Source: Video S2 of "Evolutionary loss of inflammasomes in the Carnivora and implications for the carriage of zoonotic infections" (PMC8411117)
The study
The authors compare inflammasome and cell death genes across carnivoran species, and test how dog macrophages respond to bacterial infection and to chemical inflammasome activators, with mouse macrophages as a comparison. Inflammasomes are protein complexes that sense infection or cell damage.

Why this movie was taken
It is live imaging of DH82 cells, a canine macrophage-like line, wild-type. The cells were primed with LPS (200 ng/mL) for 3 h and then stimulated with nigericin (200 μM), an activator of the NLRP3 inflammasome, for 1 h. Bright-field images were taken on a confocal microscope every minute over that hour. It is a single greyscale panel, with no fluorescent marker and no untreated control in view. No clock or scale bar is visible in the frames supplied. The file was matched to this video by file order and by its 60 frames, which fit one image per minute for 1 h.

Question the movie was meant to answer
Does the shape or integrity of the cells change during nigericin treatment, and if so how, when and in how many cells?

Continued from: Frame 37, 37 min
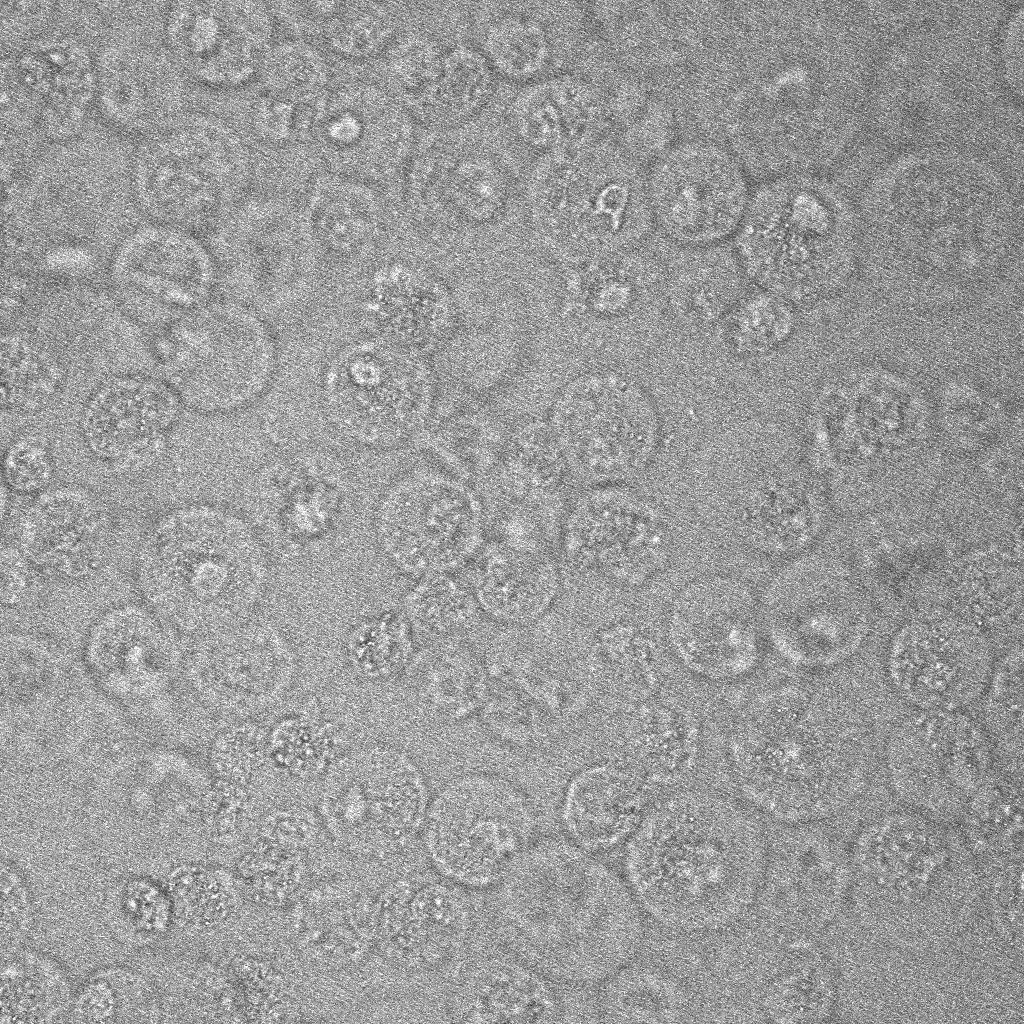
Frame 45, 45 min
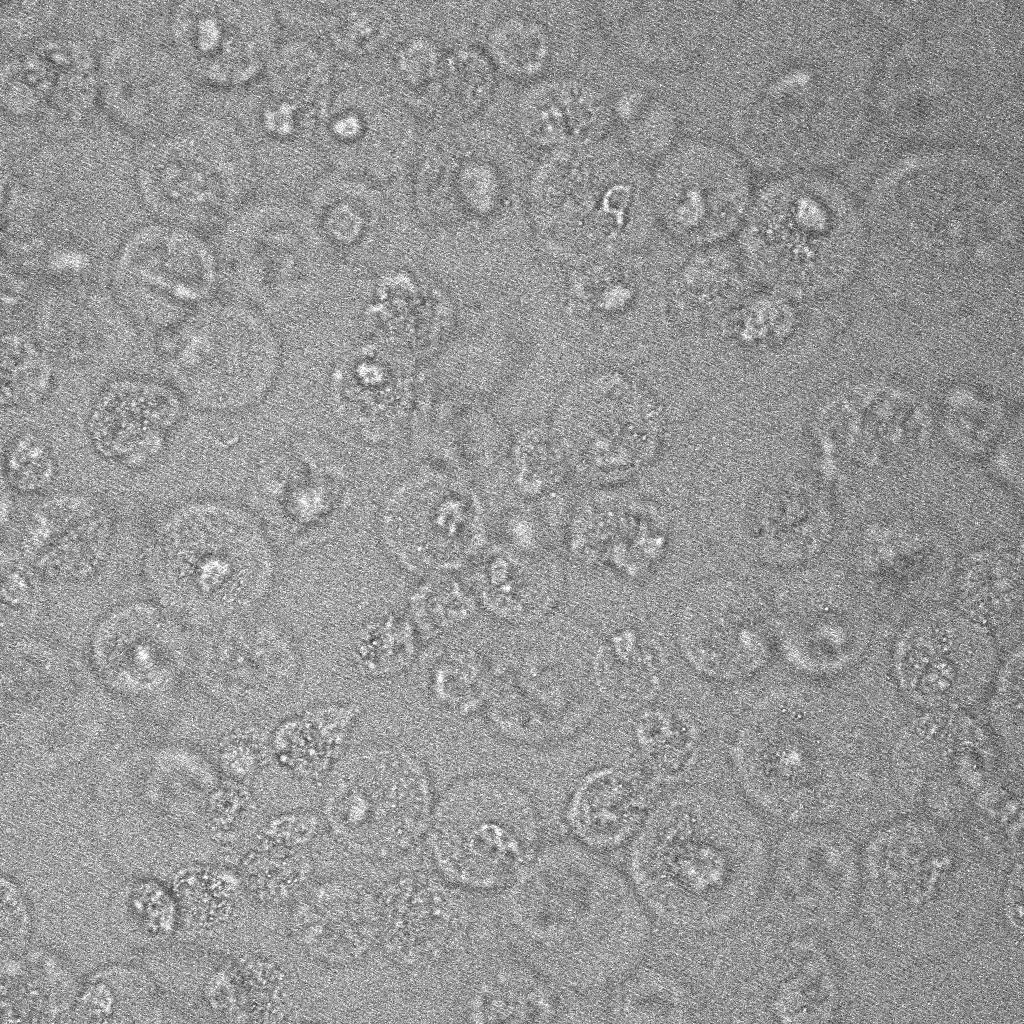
Fewer cells are now rupturing, and the main change is collapse of their contents. Just left of centre, the disc beneath a granular remnant loses its rim in steps between about 38 and 42 min, leaving sparse granules around its bright body. That body survives this probable membrane failure, which supports a retained, probably condensing nucleus, although a vacuole could also persist. Pale outlines at lower left dim from 38-40 min without a clean break; they had already lost their crisp rims by about 20 min, so they are not counted as new ruptures.

In the round cell near the centre, granules that filled the disc draw in around a refractile body by 40-42 min, while a fainter rim stays at nearly the same diameter. The organelles have probably lost their cytoskeletal support inside an envelope that may already leak, so an outline alone no longer implies a living cell. The compact bodies persist in many cells, so they are not a brief focus shift, though a lasting one may still sharpen them. Several large discs hold their width, and no cell visibly recovers.

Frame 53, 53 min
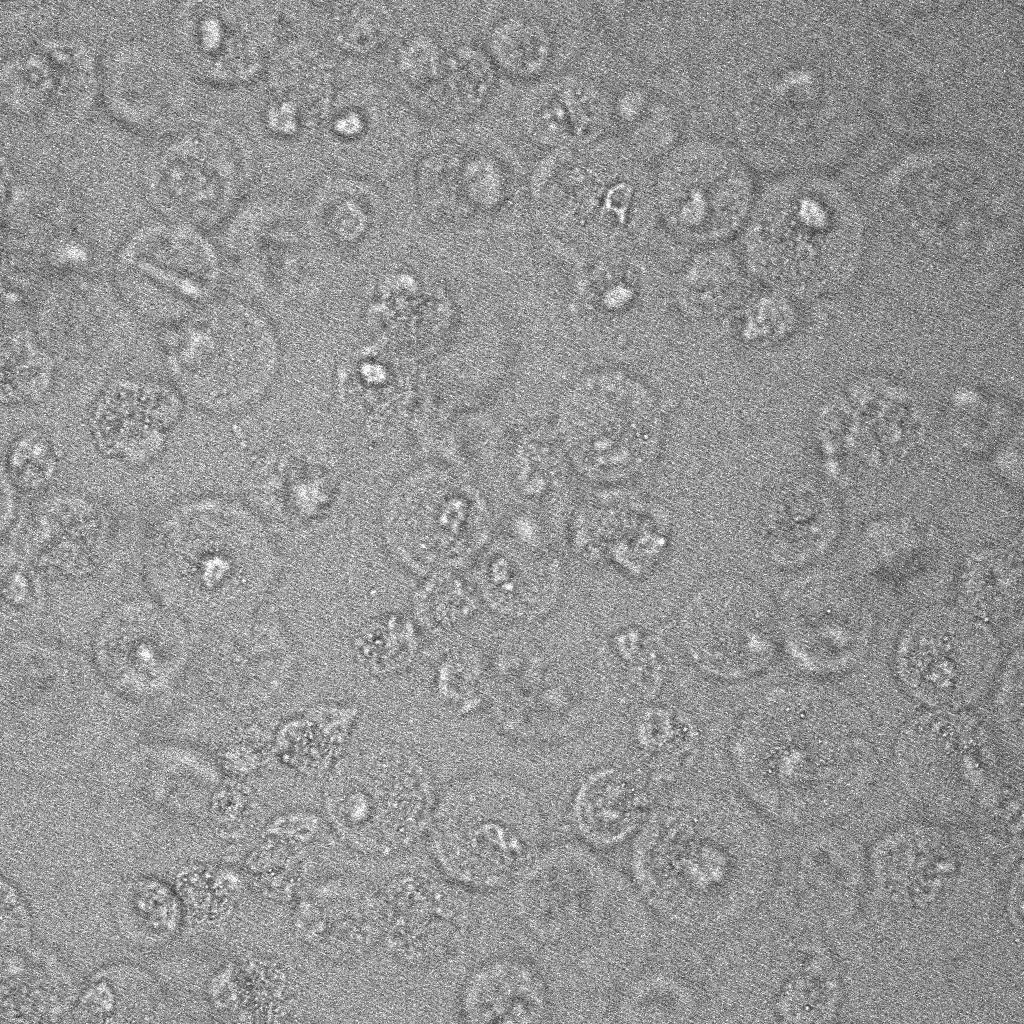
The population has largely reached an end state: most cells are either spent remnants or swollen envelopes that no longer change size, and little active remodelling is left. No new rupture is clear in this interval. The broad pale disc below the centre and the pale disc to the lower left of centre are both hard to trace, but they were already faint and show no sudden loss of rim, and many rims soften together as contrast falls.

Compact refractile bodies stay in the same places in both outlined cells and remnants, which fits nuclei or condensed material held by residual cytoskeleton rather than mobile contents. The large outlined discs keep nearly the same diameter, as expected if leaky membranes no longer sustain an osmotic gradient, although intact membranes at equilibrium would look similar. No remnant reinflates and no disc regains ruffles or blebs, so the damage appears irreversible within this hour.

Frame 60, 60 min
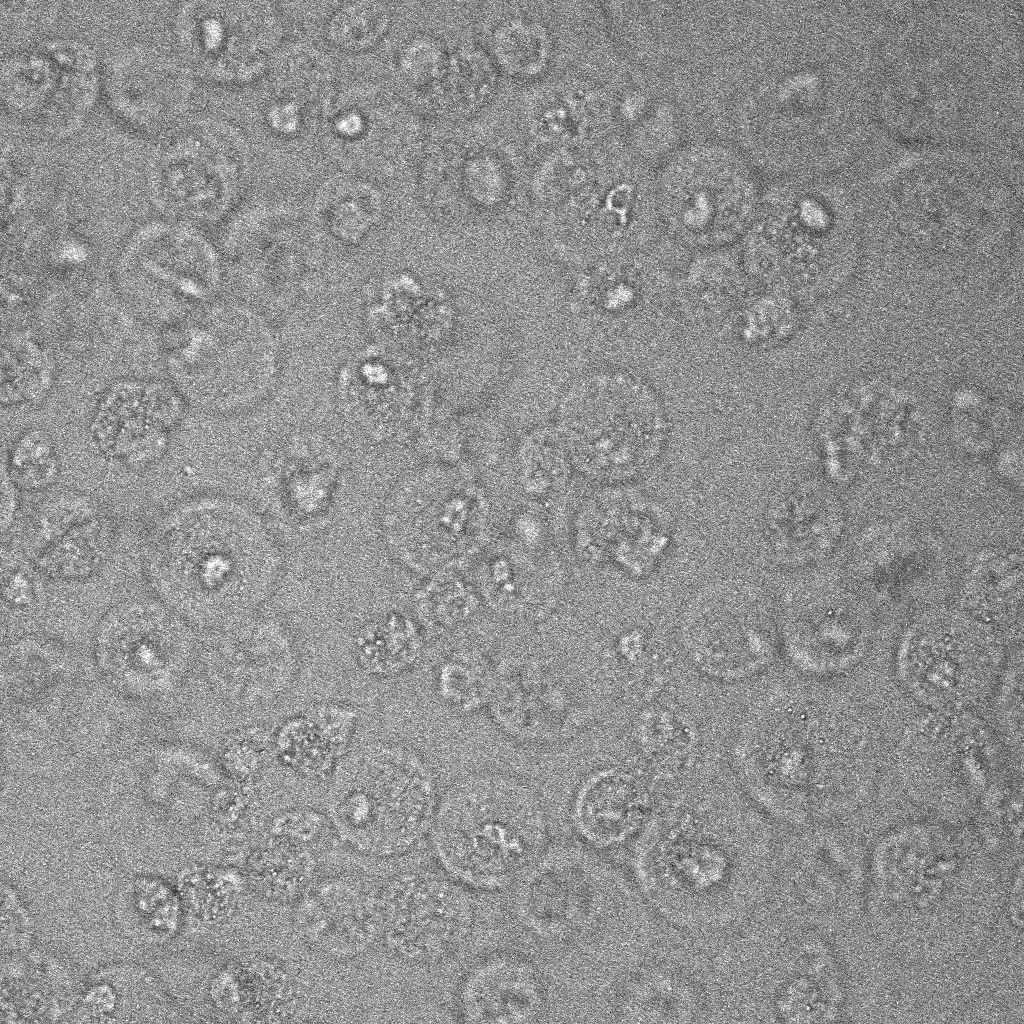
The population stays in its end state: the surviving envelopes hold their size, and remnants neither spread nor reinflate. The large disc left of centre keeps its diameter and central refractile body, as expected if water movement has largely stopped, whether through leak or osmotic balance. Near the lower left edge, the faint halo around a compact granular heap is hard to trace, but that cell had already lost its rim by about 22 min, so this is an old remnant rather than a late collapse. The broad disc below the centre still shows part of its outline.

Over the hour, almost all cells swelled by about 15 min and at least twenty lysed at staggered times, the first at about 8 min, most by 26 min and a few later. At least sixteen followed discs still have a rim at the end. Lytic death fits pyroptosis, but without an untreated, caspase-1/4-deficient or NLRP3-deficient comparison, nigericin's direct toxicity remains possible. The persistent rims cannot tell us how many cells are permeable.

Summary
DH82 cells primed with LPS lose control of their volume in nigericin, which exchanges potassium for protons. In mouse and human macrophages, the potassium loss activates NLRP3, caspase-1 and gasdermin D; dogs carry a caspase-1/4 fusion instead of a separate caspase-1 (PMC11273388). Ion movement and membrane pores can both draw water in. At 0 min most cells are ruffled, knobbly or compact. By 5-7 min many are smooth, wider, paler discs, probably using up folded membrane, while a minority still make and retract blebs, so their actomyosin cortex works. Nearly all have swollen by about 15 min. Rupture overlaps with this swelling: the first disc loses its rim at about 8 min, several more by 13 min, at least a dozen between 16 and 22 min, and a few later, to about 42 min. Each leaves granules or a granular heap, probably organelles held around the nucleus after cytosol escapes. From about 30 min, compact refractile bodies sharpen inside both discs and remnants. By 45-60 min remnants and pale envelopes barely change, and no cell visibly recovers. Falling contrast and focus changes make some late rim losses uncertain.

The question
Partly answered. Shape clearly changes in almost the whole field: the 0 and 7 min frames show ruffled cells becoming discs, and this is nearly complete by 15 min. Integrity is also lost, in a subset: at least twenty cells lose their rims for good between about 8 and 42 min, and the 15 and 23 min frames show granules where intact discs had been. Yet at least sixteen followed discs keep an outline to 60 min, so universal rupture is not shown. Without a permeability dye, I cannot count leaky or dead cells. Without untreated or inflammasome-deficient controls, the movie cannot separate pyroptosis from direct toxicity at this high nigericin dose.

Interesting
1. Many cells stay ballooned to 60 min without visibly tearing. In mouse macrophages lacking NINJ1, dead cells also keep a ballooned shape (PMC9754625), so final tearing may be inefficient here. Persistence is fairly sure; the mechanism is a guess. Image a permeability dye with LDH release, and test NINJ1 clustering or knockout.

2. Swelling begins within 1-5 min and the first cells rupture by 8-9 min, which seems early for the whole inflammasome pathway, so direct ion imbalance may drive it. Timing within the movie is fairly sure, though the delay between adding nigericin and the first frame is unknown; the cause is uncertain. Compare vehicle, unprimed cells, lower doses, NLRP3 inhibition and gasdermin D knockout, after checking that the inhibitor works in dog cells.

3. Refractile bodies sharpen together in many cells, mostly reaching half their final brightness between 31 and 37 min, although rim loss is staggered. A shared ionic or acid stress might condense nuclei independently of rupture. However, the field drifted and the focus shifted from about 25 min, and vacuoles remain possible, so confidence is low. Test with a live DNA dye, a pH reporter and z-stacks.

